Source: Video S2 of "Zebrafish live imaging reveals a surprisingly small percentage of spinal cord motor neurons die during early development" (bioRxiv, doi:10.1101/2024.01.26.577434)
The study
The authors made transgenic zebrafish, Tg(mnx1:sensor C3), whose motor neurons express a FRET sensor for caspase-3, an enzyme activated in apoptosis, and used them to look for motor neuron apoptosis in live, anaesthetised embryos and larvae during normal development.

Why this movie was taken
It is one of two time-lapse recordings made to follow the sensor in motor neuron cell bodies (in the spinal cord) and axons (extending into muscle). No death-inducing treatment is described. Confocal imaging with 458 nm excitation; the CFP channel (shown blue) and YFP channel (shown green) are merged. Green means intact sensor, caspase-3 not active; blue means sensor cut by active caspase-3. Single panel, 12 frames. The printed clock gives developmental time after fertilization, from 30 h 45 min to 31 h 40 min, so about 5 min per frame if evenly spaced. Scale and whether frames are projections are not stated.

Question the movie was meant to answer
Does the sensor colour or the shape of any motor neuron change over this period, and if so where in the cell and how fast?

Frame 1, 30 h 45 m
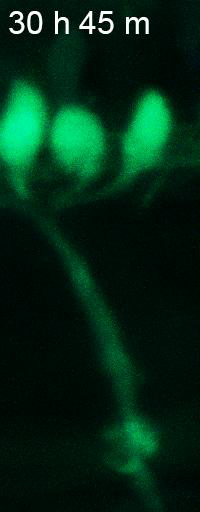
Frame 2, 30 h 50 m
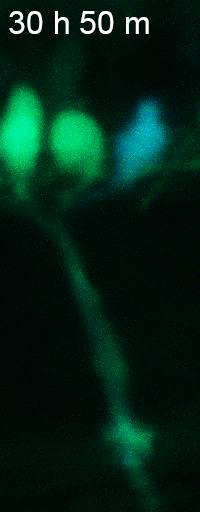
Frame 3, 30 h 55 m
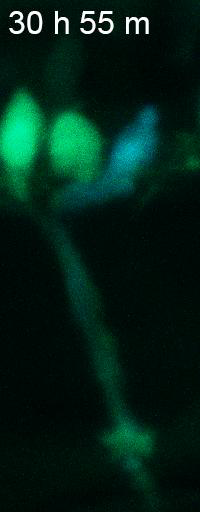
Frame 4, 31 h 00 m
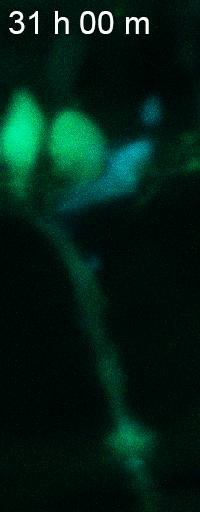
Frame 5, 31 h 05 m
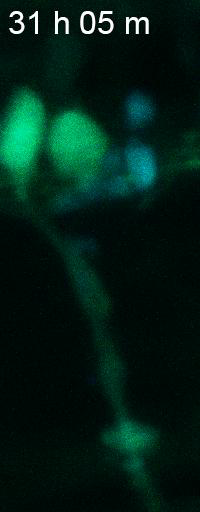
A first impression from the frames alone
Axonal sensor shifts in the same interval as the soma, with no visible delay near the distal swelling. Seen: by 30 h 50 m the CFP/YFP ratio has risen from exit to swelling, not beyond it, and the stretch near the swelling is no later than that near the cord. Inference: cleaved sensor diffusing from the soma along such a long thin process would be expected to arrive later and weaker distally, so caspase-3 was probably active locally along the axon. The alternatives are that activation began in the axon and spread back, or travelled as a wave faster than 5 minutes. Apoptosis of soma and axon together differs from dying-back or Wallerian-type loss.

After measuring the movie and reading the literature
Dying motor neuron's axon and body switch together
In both of two filmed zebrafish motor neurons that died, the caspase sensor changed colour in axon and cell body between the same two frames, as the authors already state; the films are too slow to show where the enzyme started or whether it acted locally in the axon.

The tests needed for the interpretation cannot be run on these data: there is no single-neuron label, no frames faster than 3 min, no anchored sensor, no severed axon, and the scan or stack order is not stated. Whether caspase-3 acted locally in the axon is therefore not settled.

What is seen: in 2 of 2 filmed dying zebrafish motor neurons, soma and axon change sensor colour in the same frame interval. In Video S2, between 30 h 45 and 30 h 50, the soma's blue/green ratio goes 0.49 to 1.06 while two neighbours change by 0.01 or less. The axon bundle rises by 0.08-0.14 near the cord (only 1.5-2.5 sd) and 0.12-0.27 from mid-axon to the swelling (2-7 sd). Raw blue rises near the swelling, so this is not only green loss. The first stretch past the swelling shifts too, contrary to the first reader. The slow later rise is mostly drift shared with healthy somata. Video S1 repeats the same-interval shift.

The inference that diffusion would be visibly late does not hold at 5 min. The distance is about 37 um, and a model with cleavage only in the soma gives 74-100% converted sensor there by 300 s for a 40-um axon (43-90% for 80 um; assumed constants).

Video S1 gives the only positive hint, 1 of 2 movies. With the soma averaging 0.79, a 3-um2 distal patch reads 1.04 in rows not used to choose it, with none before and none in the cord-side axon. But the lower soma holds an equally blue window (1.03), so the axon end is simultaneous, not first; and if the greener upper soma is nucleus or overlap, diffusion survives. In S2 size-matched windows show no distal lead (0.846 against 0.838).

Later movement of cut material toward the cord is only partly supported: in S1 the swelling loses blue as mid-axon gains, but total blue is not constant and soma fragments may fill the cord side; in S2 total blue falls and swelling blue recovers.

The source paper states the observation and conclusion for this movie and these times and shows them in Fig 3B. All five figures and the text through the Methods were read; no ratio profile or diffusion argument appears. The nearest other paper opened, PMC3121597, used anchored sensors in culture and found no soma-neurite delay for caspase-3.

Verdict: observation mostly right and already published; local activation about even odds and untested. The residual lead, axonal cleavage simultaneous with the soma followed by cordward movement, is about 12%.

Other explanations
1. Diffusion of cleaved sensor or active caspase from the soma: allowed in S2, and in S1 if the upper soma is nucleus or overlap (model at 180 s, 40 um, fast cleavage: 65-99%). About 35%.
2. Axon-first activation spreading back: about 7%. Segment averages hint at it, but size-matched windows show no distal lead over the soma in S1 or over the cord end in S2.
3. Trigger wave: egg extract carries apoptotic waves at about 27.5 um/min (PMC11237086), crossing 37 um in about 1.4 min. Compatible, untested; one form of local activation, so inside the 50%.
4. Movement of cut material, for the later cord-side blue. S1: swelling bin falls 22,200 to 9,400 (frame 4 to 5) as mid-axon bins rise 5,100 to 12,800. Against: total is not constant (39,600, 33,000, then 57,000 by frame 11), and cord-side bins can fill with blue fragments from the soma. S2: total falls 53,700 to 33,500 by frame 4 and swelling blue recovers (9,900 to 18,800), which looks partly like focus.
5. Bleaching, focus or display artefact for the frame 1-2 step: about 5%; control somata are flat and raw blue rises. It explains most of the slow later rise.

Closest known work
Nearest: the source preprint 10.1101/2024.01.26.577434 (opened): same movie, observation and conclusion. Left over: a ratio profile along the axon, the correction that the shift passes the swelling, the diffusion estimate showing 5 min is too slow to infer local activation, and one fully converted distal patch in S1.
- PMC3121597 (opened, passages): tau-anchored caspase sensors in cultured neuroblastoma cells; no time difference between soma and neurites for caspase-3 and -9 after staurosporine, caspase-6 later in neurites. Same simultaneity; differs in culture, drug, and anchoring to restrict diffusion, the control missing here.
- PMC4848850 (opened, passages): caspase-3 FRET probe in cerebellar slices resolves nucleus, perikaryon and processes; no soma-axon order in minutes in the passages read.
- PMC11237086 (opened, passages): apoptotic waves in frog egg extract, about 27.5 um/min; not neurons.
- PMC11947996 (opened, passages): same group's muscle sensor fish; cites 5-10 min breakdown of blue neuronal cells.
- PMC11686342 and PMC7373242 (search abstracts only): apoptotic wave from axon injury to soma in human neurons; p75 retrograde death signalling.

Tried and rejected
- Bleaching or channel drift for the frame 1-2 shift: rejected, control somata move by 0.01 or less.
- Noise selection or background making the S1 patch: rejected, held-out rows 1.04 and 1.043, three backgrounds 1.00-1.06, none in frames 1-2.
- Axon end ahead of the soma in S1: came out against, size-matched windows 1.027 and 1.03.
- Distal lead in S2: came out against, 0.846 and 0.838.
- 'Diffusion is too slow': rejected at 5-min frames, under assumed D and geometry.
- Ranking soma against axon in S2: impossible, soma already fully converted at frame 2.
- Conserved cordward shift of blue: not supported in S2, only partly in S1.

